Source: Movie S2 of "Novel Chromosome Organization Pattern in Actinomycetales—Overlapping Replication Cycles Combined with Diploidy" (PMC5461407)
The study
The authors label chromosome origins, the terminus region and the replication machinery in live C. glutamicum, a rod-shaped actinobacterium that grows at its poles, and combine microscopy with measurements of DNA content to work out how replication and chromosome arrangement relate to growth and division.

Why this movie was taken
To follow the replication machinery in living cells over time. The native dnaN gene is replaced by dnaN-mCherry, so all DnaN (the replisome sliding clamp) carries mCherry; the strain grows like wild type. Red is DnaN-mCherry, overlaid on a grey transmitted-light image of the cells. It is a single panel. Cells grow in rich BHI medium in a microfluidic chamber at 30°C, imaged every 5 min for a stated total of 230 min (46 frames). No clock or scale bar is visible in the first and last frames. Doubling time in this medium is about 63 min in the paper's culture measurements.

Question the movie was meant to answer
Where in the cells does DnaN signal appear, how many foci are there per cell, and how do they behave as cells grow and divide?

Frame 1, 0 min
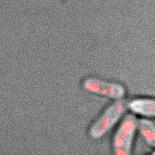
These *Corynebacterium glutamicum* rods carry their genome on circular chromosomes, each copied by two forks that leave one origin and meet at the terminus. DnaN, the ring-shaped sliding clamp, holds the polymerase on DNA, and clamps accumulate around active forks, particularly on the lagging strand. A DnaN-mCherry focus therefore reports a working replisome, or several too close to resolve, while unloaded clamps should give diffuse signal. In earlier work, ParB-bound origins are anchored at the poles through DivIVA, which also directs wall growth there. The movie can test where replisomes assemble, whether they move, and whether new rounds begin before earlier ones or division finish.

Replication is already under way, and the cells are not synchronized. The two rods meeting at a sharp angle are probably sisters just after the snapping division typical of this group, though the division itself precedes the frame. Both hold clamp foci: one has a strong focus near its free pole and about two weaker ones further in, and the other has one near the shared junction and one or two toward its far end. More than one replication site per young cell suggests several chromosomes or separated forks. The rod below carries nearly continuous signal, probably crowded replisomes. The bright-looking neighbour has only weak, diffuse DnaN, so it may not be replicating, or may lie out of focus.

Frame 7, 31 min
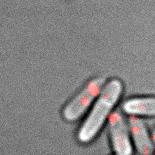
The replisomes migrate inward while the cells elongate from their poles. In the outer of the two sisters, the clamp focus near the free pole has shifted to about mid-cell by 31 min, leaving that half without foci. Polar wall growth contributes, but it probably also reflects forks working through DNA toward the terminus. Its sister's distal foci likewise move toward mid-cell between 10 and 20 min.

That sister then builds a septum, faint at 26 min and clear at 31, about a third of the way from the junction pole, so division will be unequal. Only a weak DnaN focus remains beside it. Replication may be ending, but the cell also turned bright like its neighbour, so tilt or defocus could hide foci; this strengthens that explanation for the neighbour.

In the rod below, a strong focus appears at one pole by 15 min while inner signal persists, suggesting a new round starting at a polar origin before the earlier one finished.

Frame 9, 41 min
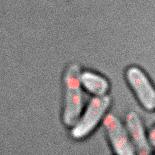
The septated cell has divided, snapping apart between 36 and 41 min into a short and a long daughter that swing into a sharp V. In earlier high-speed imaging, *C. glutamicum* daughters separated in about 10 ms, consistent with mechanical rupture around the finished septum, and stayed joined at a hinge [PMC4999543]. Here the daughters still touch at one edge.

No clear clamp focus was visible in either half at 36 min, but at 41 min the long daughter has a distinct focus near its new pole and a fainter one further in. It may have started a round at a new-pole origin around division, but its contrast also changed as it moved, so existing replisomes may simply have come into focus. The short daughter has only weak signal.

The undivided sister keeps its two foci, so its replication continues. In the rod below, the polar focus now resolves into two adjacent spots, probably replisomes separating as one moves inward, while the inner focus strengthens. That supports overlapping rounds.

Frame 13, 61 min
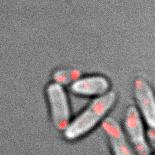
The undivided sister starts new replication rounds before it divides. By 51 min a clamp focus appears at each old pole while the inner foci persist, probably replisomes assembling on pole-anchored origins of two already segregated chromosomes. This is stronger evidence for overlapping rounds than the rod below gave.

Between 56 and 61 min that cell snaps in two, swinging its shorter daughter roughly sideways over the first division's short daughter. The shorter daughter inherits two foci, one at its old pole and one near the new pole. The longer keeps only its old-pole focus. Its inner focus, still present at 56 min, is gone, so the older round may have finished around division, though a contrast change could hide it.

In the long daughter of the first division, the two foci near the new pole shift inward and merge into one strong focus by 61 min. Their persistence supports genuine replication there. The first short daughter lengthens with little clamp signal, so it may be between rounds or out of focus.

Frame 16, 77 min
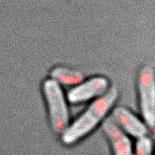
Replisomes in the youngest cells leave the poles and converge while the rods lengthen. In the shorter daughter of the latest division, the new-pole focus moves inward and by 72 min joins the old-pole focus in a continuous band, still unresolved at 77 min. The two sites are probably working on one or two chromosomes whose unreplicated DNA lies centrally. Its longer sister keeps one old-pole focus, now set slightly inside the tip; polar wall growth could produce much of that offset.

The first division's long daughter retains its strong focus, which broadens, perhaps as forks separate. A weaker site appears in its other half at 66 min but fades by 77, so it may be brief or drift out of focus. Its short sister shows only diffuse DnaN until 77 min, when a compact focus appears near the new pole, possibly the start of a round.

Nearby, another rod snaps into a V by 66 min, with clamp foci in both daughters, so replication again spans division.

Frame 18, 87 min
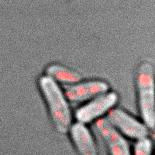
The first division's long daughter divides again, snapping into a V between 77 and 82 min, only about 40 min after its own birth. Unequal division probably gave it a head start: it was born about 1.7 times as long as its short sister, and the culture average is about 63 min. Its upper daughter, which should inherit the strong DnaN focus, shows only a weak band and then faint signal once it turns bright. Meanwhile its short aunt loses that bright look and shows three foci at once. Replisomes probably did not vanish and assemble so fast; tilt or defocus likely hid and revealed them, and clamp signal overlaid on a bright cell also has little room to show. I therefore withdraw the suggestion that this short cell was between rounds or just starting at 77 min.

In the longer daughter of the later division, the polar focus fades at 82 min, then reappears at 87 about a third of the way in. The cell lengthens too, but this shift probably also reflects replisome migration. In a nearby rod, foci now line up from pole to mid-cell, consistent with separated forks or overlapping rounds.

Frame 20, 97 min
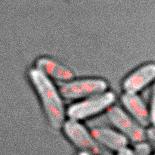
Replication continues straight through two more divisions. The nearby rod whose foci were lined up snaps between 87 and 92 min. Its upper daughter keeps a strong DnaN focus at the old pole, while the inner foci dim as the cell turns brighter, so their loss is uncertain. The rod beside the cluster snaps into a V between 92 and 97 min. One daughter keeps the large focus; the other loses its bright look and shows an elongated row of clamps, again suggesting that tilt or defocus had hidden replisomes.

In the youngest short cell, the band resolves by 92 min into three foci, then into a strong site near the new pole and a paired site toward the old pole, probably segregating forks or chromosomes. Its longer sister now has two distinct foci, one near mid-cell, perhaps separated forks or two rounds. In the short aunt, the inner clamps spread into a row of about three dim sites while a site near one pole weakens but stays within the outer sixth of the cell. Several replisomes are probably active there, without a clear pole-to-centre movement.

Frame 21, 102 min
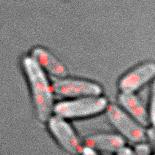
No cell divides in this interval, and the replisomes sort into more distinct sites, often one in each half of a cell. In the youngest short cell, the paired site condenses into one compact DnaN focus, well apart from the strong new-pole site, which fits two chromosomes being copied separately. In the V-shaped pair beside the cluster, the row of clamps resolves into two foci, perhaps diverging forks or separate rounds.

The upper daughter born around 82 min now shows weak DnaN near both poles, although it still looks bright. These may be new rounds at pole-anchored origins, or replisomes returning to focus. A rod below likewise gains a clear focus opposite its existing one, where only faint signal lay before.

The short aunt keeps two inner foci, and an intense spot sits at its pole, against its neighbour. The aunt already had a weaker site near that pole, so the spot is probably its polar replisome; movement between exposures could misplace it, and it looks vivid partly because it lies over the dark gap between the cells.

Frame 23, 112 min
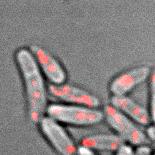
The longest rod is preparing to divide while a polar replication site appears at its opposite end. A septum becomes visible about a third of the way from its new pole by 112 min, so this division will again be unequal. Two DnaN foci remain in the larger compartment, where another appears at the old pole, probably a new round overlapping an older one. The smaller compartment shows no focus; it may be between rounds.

In the youngest short cell, the replisomes approach each other. The site opposite its strong focus leaves the growing pole for mid-cell, more than elongation alone explains.

The short aunt's clamp signal separates into two clusters, one per half, which spread into winding bands by 112 min. Several replisomes probably now work on segregating chromosomes. The left cluster reaches the pole where the intense spot lay, suggesting that spot was indeed the aunt's.

The bright daughter's weak polar signal extends inward and resolves into two foci, favouring active replication, although its contrast changes too.

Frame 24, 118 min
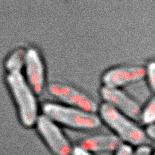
The longest rod completes its unequal division, snapping at the septum seen at 112 min, about 55 min after its own birth and close to the culture's 63 min average. The smaller daughter swings sharply aside while still touching its sister at one edge. It shows faint DnaN at its far end. The larger daughter should inherit three foci, but only weak signal remains near its poles. Its brighter look suggests that tilt hid replisomes, so this does not show that replication ended.

The snap probably pushed the youngest short cell round by about 35° and tipped it: the end that was out of focus is now bright, and the other end fades. Its clamps now show mainly toward that second end, away from the bright tip. Tilt could have hidden replisomes at one end and revealed them at the other; a full flip or a real crossing of the cell is possible but not needed.

In the V-shaped pair beside the cluster, one daughter's broad DnaN focus becomes a row reaching toward the far pole, probably separating forks or additional rounds, although the cell also shifted. The short aunt keeps one clamp cluster per half, supporting replication on segregating chromosomes.

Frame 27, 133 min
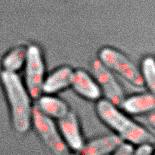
Two neighbouring cells divide between 128 and 133 min, and replication continues in all four daughters. The short aunt snaps about 92 min after its birth, well beyond the 63 min average, fitting its small size at birth. Its two DnaN clusters had spread into a chain of foci along the rod; now one daughter has a fainter site and the other a pair, all toward the new poles. The missing old-pole signal may have tilted out of focus as the cells swung.

The neighbour just below, the once-bright daughter born around 82 min, snaps about 51 min after its birth. It carries a large clamp cluster in one half, and the weak site in its other half, hardly visible at 118 min, sharpens by 123 and persists. After the snap, each daughter holds one compact focus, suggesting each inherited a chromosome still being copied.

In the youngest short cell, the clamp row separates into three spaced foci, one near a pole, probably separating forks or overlapping rounds. The longest rod's larger daughter regains two faint foci, consistent with hidden replisomes, though new rounds remain possible.

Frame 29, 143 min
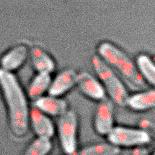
Three more cells divide, and DnaN foci persist in all six daughters, so replication again spans division. Two snap between 133 and 138 min. In the central rod each daughter receives one focus, and the stronger signal switches from one half to the other as the cells swing, probably because tilt alters how well each replisome is in focus. The lower-left rod gives one daughter a strong old-pole focus and the other two weaker foci. The youngest short cell follows by 143 min, roughly 82 min after birth, splitting its three foci two to one, consistent with segregated chromosomes already being copied.

In an undivided rod with three foci, the replisome at one pole moves inward and elongates, again suggesting departure from a polar origin as forks advance or separate. The longest rod's larger daughter draws its two foci into one cluster, while its smaller sister's focus, clear at 138 min, disappears. That round may have ended, but the cell's contrast changed as well.

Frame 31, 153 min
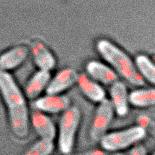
The three-focus rod beside the upper-right cell divides between 148 and 153 min, and both daughters still contain replisomes. Just beforehand it had DnaN at both poles and an inner focus, with the signal at one pole briefly doubled, so new rounds had probably begun at pole-anchored origins. Afterward each daughter shows one clear focus away from its old pole. The old-pole tips also turn bright, so tilt may hide the other sites.

In the rod just below the new pair, the large DnaN focus shifts from near one end to mid-cell as the cell lengthens, repeating the inward migration. Another cell gains a distinct focus at one pole by 148 min, which merges with its inner focus into a band.

The longest rod's larger daughter resolves its cluster into two or three sites, probably separated replisomes or ones returning to focus. Its smaller sister regains a weak focus, so my suggestion that its round had ended is doubtful.

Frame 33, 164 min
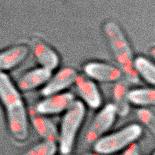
No cell clearly divides in this interval, while the longest upper-right rod displays its fullest set of replisomes yet. It lengthens as its central DnaN band stretches toward the outer half, and by 164 min a chain of about five foci runs from a faint site near the outer pole to the opposite pole. This fits overlapping rounds on segregating chromosomes, but the cell also loses its bright look, so tilt may have revealed sites already present.

The long rod at the left edge now has one strong focus in each half, with a contrast step between them that may be a forming septum; each future daughter would inherit a chromosome being copied. In a lower-left cell, one large site gives way to foci at both ends and an inner one, suggesting new polar rounds or refocusing.

Beneath the recently divided pair, the large focus does not stop at mid-cell. It carries on toward the new pole, reaching about four-fifths of the way along by 164 min, and two weaker sites show behind it. The replisome probably travels with DNA segregating to that end, although the opposite end also brightens, so tilt may add to the apparent shift. A neighbour's focus fades as it brightens, which cannot establish termination.

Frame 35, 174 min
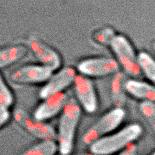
Two more rods divide, and their daughters keep replicating. The long left-edge rod snaps by 169 min where the contrast step lay, confirming that it was a septum, and DnaN is visible in both daughters just afterward. The longest upper-right rod follows between 169 and 174 min. Its clamp chain first gathers into one outer polar site, a middle band and an inner polar site; the short outer daughter then swings aside with one focus, while the longer one carries an extended cluster toward its old pole. That unequal split suggests several segregated chromosomes were already being copied.

In the lower-left cell, one polar focus persists while the inner signal lengthens into a band, favouring a separate polar round. The upper-left cell gains a second site near its opposite end, probably from fork separation or a new round.

A bright, nearly focus-free cell in the lower centre shows a large DnaN cluster at one end by 174 min, as that end darkens. Existing replisomes probably came into focus, so weak signal in bright cells still cannot show that replication has stopped.

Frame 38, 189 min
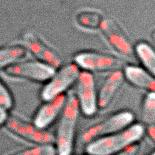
No cell clearly divides in this interval; instead the rods lengthen while single clamp clusters resolve into spaced replisomes. In three central cells, a large DnaN cluster near one end becomes a polar site plus one further in, probably as forks or sister chromosomes separate, or as a new polar round starts behind an older one. The slender rod beside them shows this best: its band moves up to one pole, the faint site at the other strengthens steadily, and weak signal remains between. Its own contrast stays fairly even, so new rounds at pole-anchored origins are more plausible than refocusing here.

The horizontal rod shows the opposite movement, as its replisomes leave one end and converge near mid-cell. Growth of that end accounts for only part of this.

The short upper-right daughter loses its focus at 184 min and regains it at 189, so a one-frame loss cannot mean termination. Its sister's new-pole focus sharpens as the cell darkens, so it may have been hidden.

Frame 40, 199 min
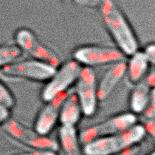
Division again catches cells already copying segregated chromosomes. The long central rod separates between 194 and 199 min: its upper daughter receives the polar and inner DnaN foci, its lower daughter the remaining one. The upper-left cell kinks over the same interval as its outer tip turns bright, but no boundary crosses it. Its replisomes stay spread along the rod, one in the bent outer part and two further in, so it is still a single cell.

In the lower-left rod, a chain of about four foci gathers into one cluster per half, as expected if sister chromosomes move apart with their replisomes. The slender rod keeps its two opposite polar sites while the weak signal between them clears, so an older round may have ended or its forks joined a polar cluster. A neighbour at the left gains a second site at its pole, probably a new round.

The horizontal rod's cluster spreads toward its other end, so the mid-cell convergence noted at 189 min was at most transient. The upper-right short daughter loses its focus again as it brightens and leaves view, which cannot show termination.

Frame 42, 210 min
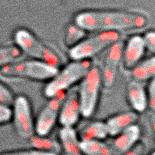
Replication again runs straight through division. The lower-left rod snaps by 204 min, each daughter inheriting one of its two clamp clusters, and two parallel rods at lower right snap between 204 and 210 min, each with a DnaN focus already in both halves. These daughters are probably born with chromosomes already being copied.

The long upper-right rod swings flat and by 210 min displays four spaced foci: a strong one near each pole and two weaker ones between. The old-pole focus was only faint at 204 min. This fits new rounds at both pole-anchored origins above older inner ones, though the change in tilt may have revealed existing sites. Its short sister, focus-free at 204 min, shows one again.

The horizontal rod's band resolves into one cluster per half, probably segregating chromosomes. In the slender rod, the lower replisome leaves the pole and moves inward.

The kinked upper-left cell straightens and remains undivided, with a small site in its outer half and a large cluster near its other end.

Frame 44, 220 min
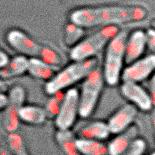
Replication again continues through two divisions. The lower-left-centre rod snaps between 210 and 215 min: one daughter swings nearly sideways with a weak DnaN focus, and the other keeps two strong adjacent sites. The swing seems to push the neighbouring rod away. The left-hand rod, whose boundary was just visible at 210 and 215 min, snaps by 220. One daughter keeps its two foci. The other, apparently empty at 210 min, shows faint signal near its old pole at 215 and a strong focus at 220. A round may have begun around division, but this cell also tilts, so an existing replisome could have come into focus.

The long upper-right rod keeps all four sites, supporting several genuine replisomes rather than a passing focus effect. In the undivided upper-left cell, the replisome near the bright pole moves further inward as the cell lengthens; polar growth could explain much of that offset. Two brightening cells lose their foci, which again cannot show termination.

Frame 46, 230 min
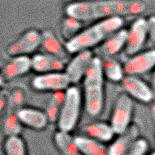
Three rods divide while their replisomes keep working. The upper-left cell snaps by 225 min. One daughter inherits the large DnaN cluster; the other keeps a new-pole focus, and a faint old-pole site strengthens into a short band by 230 min. A new polar round is plausible, but that pole also lost its bright look. The central-right rod also snaps by 225 min, leaving clamp signal in both daughters, and the central rod follows by 230 min, giving one daughter a focus near its old pole and the other a broader band.

Below them, the daughter with two adjacent foci now holds them well apart, probably as chromosomes segregate. The top rod retains four sites without dividing, supporting multiple replisomes per cell.

Across the movie, replication repeatedly spans division, with polar foci and inward shifts consistent with overlapping rounds, although tilt and the faintness of overlaid signal on bright cells limit exact counts and timing.

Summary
*C. glutamicum* copies its chromosomes almost continuously during fast growth. DnaN clamps gather around active forks, so each DnaN-mCherry focus reports one replisome or several unresolved ones. At 0 min, newly separated sisters already hold two or three foci each. By 51 min, foci appear at both poles of an undivided cell while inner foci persist, probably new rounds at pole-anchored origins. Foci often shift inward as rods elongate, as in one sister by 31 min and the shorter daughter around 72 min. One large focus went further, passing mid-cell to the new pole between 143 and 164 min. Some other shifts were confounded by rotation.

Septa form, often off-centre, and cells snap into V shapes from 41 min through 230 min. Many daughters inherit foci directly, including all six from the three divisions of 133-143 min, so replication spans division. Between 174 and 189 min, single clusters resolve into spaced sites, probably as forks or sister chromosomes separate. At 210-230 min the long upper-right rod holds four sites. A few cells grew into a crowded colony without visible arrest, consistent with the labelled clamp supporting normal growth.

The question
The movie answers this partly. DnaN foci occur near the poles, at quarter positions and around mid-cell. Most cells with clear signal show one to three; longer rods show four (230 min), and once about five (164 min). Foci appear at poles, often shift inward, merge, separate and pass to both daughters. The 0, 87, 133 and 230 min frames show positions and numbers; the 51-61 and 133-143 min intervals show polar appearance and inheritance. In the companion ParB movie most cells keep origin foci at both poles, whereas DnaN is often missing there, as expected if replisomes leave origins that stay anchored.

Counts are minimum estimates because neighbouring replisomes blur together and tilted, bright cells lose foci, partly because overlaid signal has little room to show on a bright cell. DnaN alone cannot identify origins, distinguish separated forks from overlapping rounds, or establish termination. In *E. coli* and *B. subtilis*, sister forks stay unresolved for most of the cycle [PMC5293282]; if that holds here, well-separated foci more likely mark different chromosomes or rounds.

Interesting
1. Time between divisions varies with birth size. One long daughter divided after about 40 min and three other long-born cells after about 50-57 min, while two cells born about half as long took about 82 and 92 min. In four of these (one 40 min, one 57 min and both short-born cells), birth lengths differed about twofold yet added lengths were similar, roughly 70-90% of the shorter cell's birth length. This fits other *C. glutamicum* data, where cells behave close to an "adder" that grows by a fixed length [PMC8594916]. Confidence is moderate, from few lineages. Measuring replication timing alongside length in hundreds of cells would show whether added length also sets initiation.

2. Sisters often inherit unequal focus numbers, such as two versus one at 143 min. Off-centre septa may partition chromosomes unequally, or sister chromosomes may be at different replication stages. In *M. smegmatis*, mothers with three origin foci usually divide into a smaller daughter with one and a larger with two [PMC5338351]. The difference is visible here, but its cause is uncertain because of tilt. Origin and terminus labels with DnaN, imaged in z-stacks, would separate these.

3. DnaN sites merge and later resolve, as between 61 and 92 min. Mycobacterial replisomes also split and merge over short distances [PMC5338351]; here neighbouring chromosomes may also meet, or foci may only overlap in projection. Confidence is low. Fast three-dimensional, higher-resolution tracking, including in *parB* or SMC mutants, would test this.

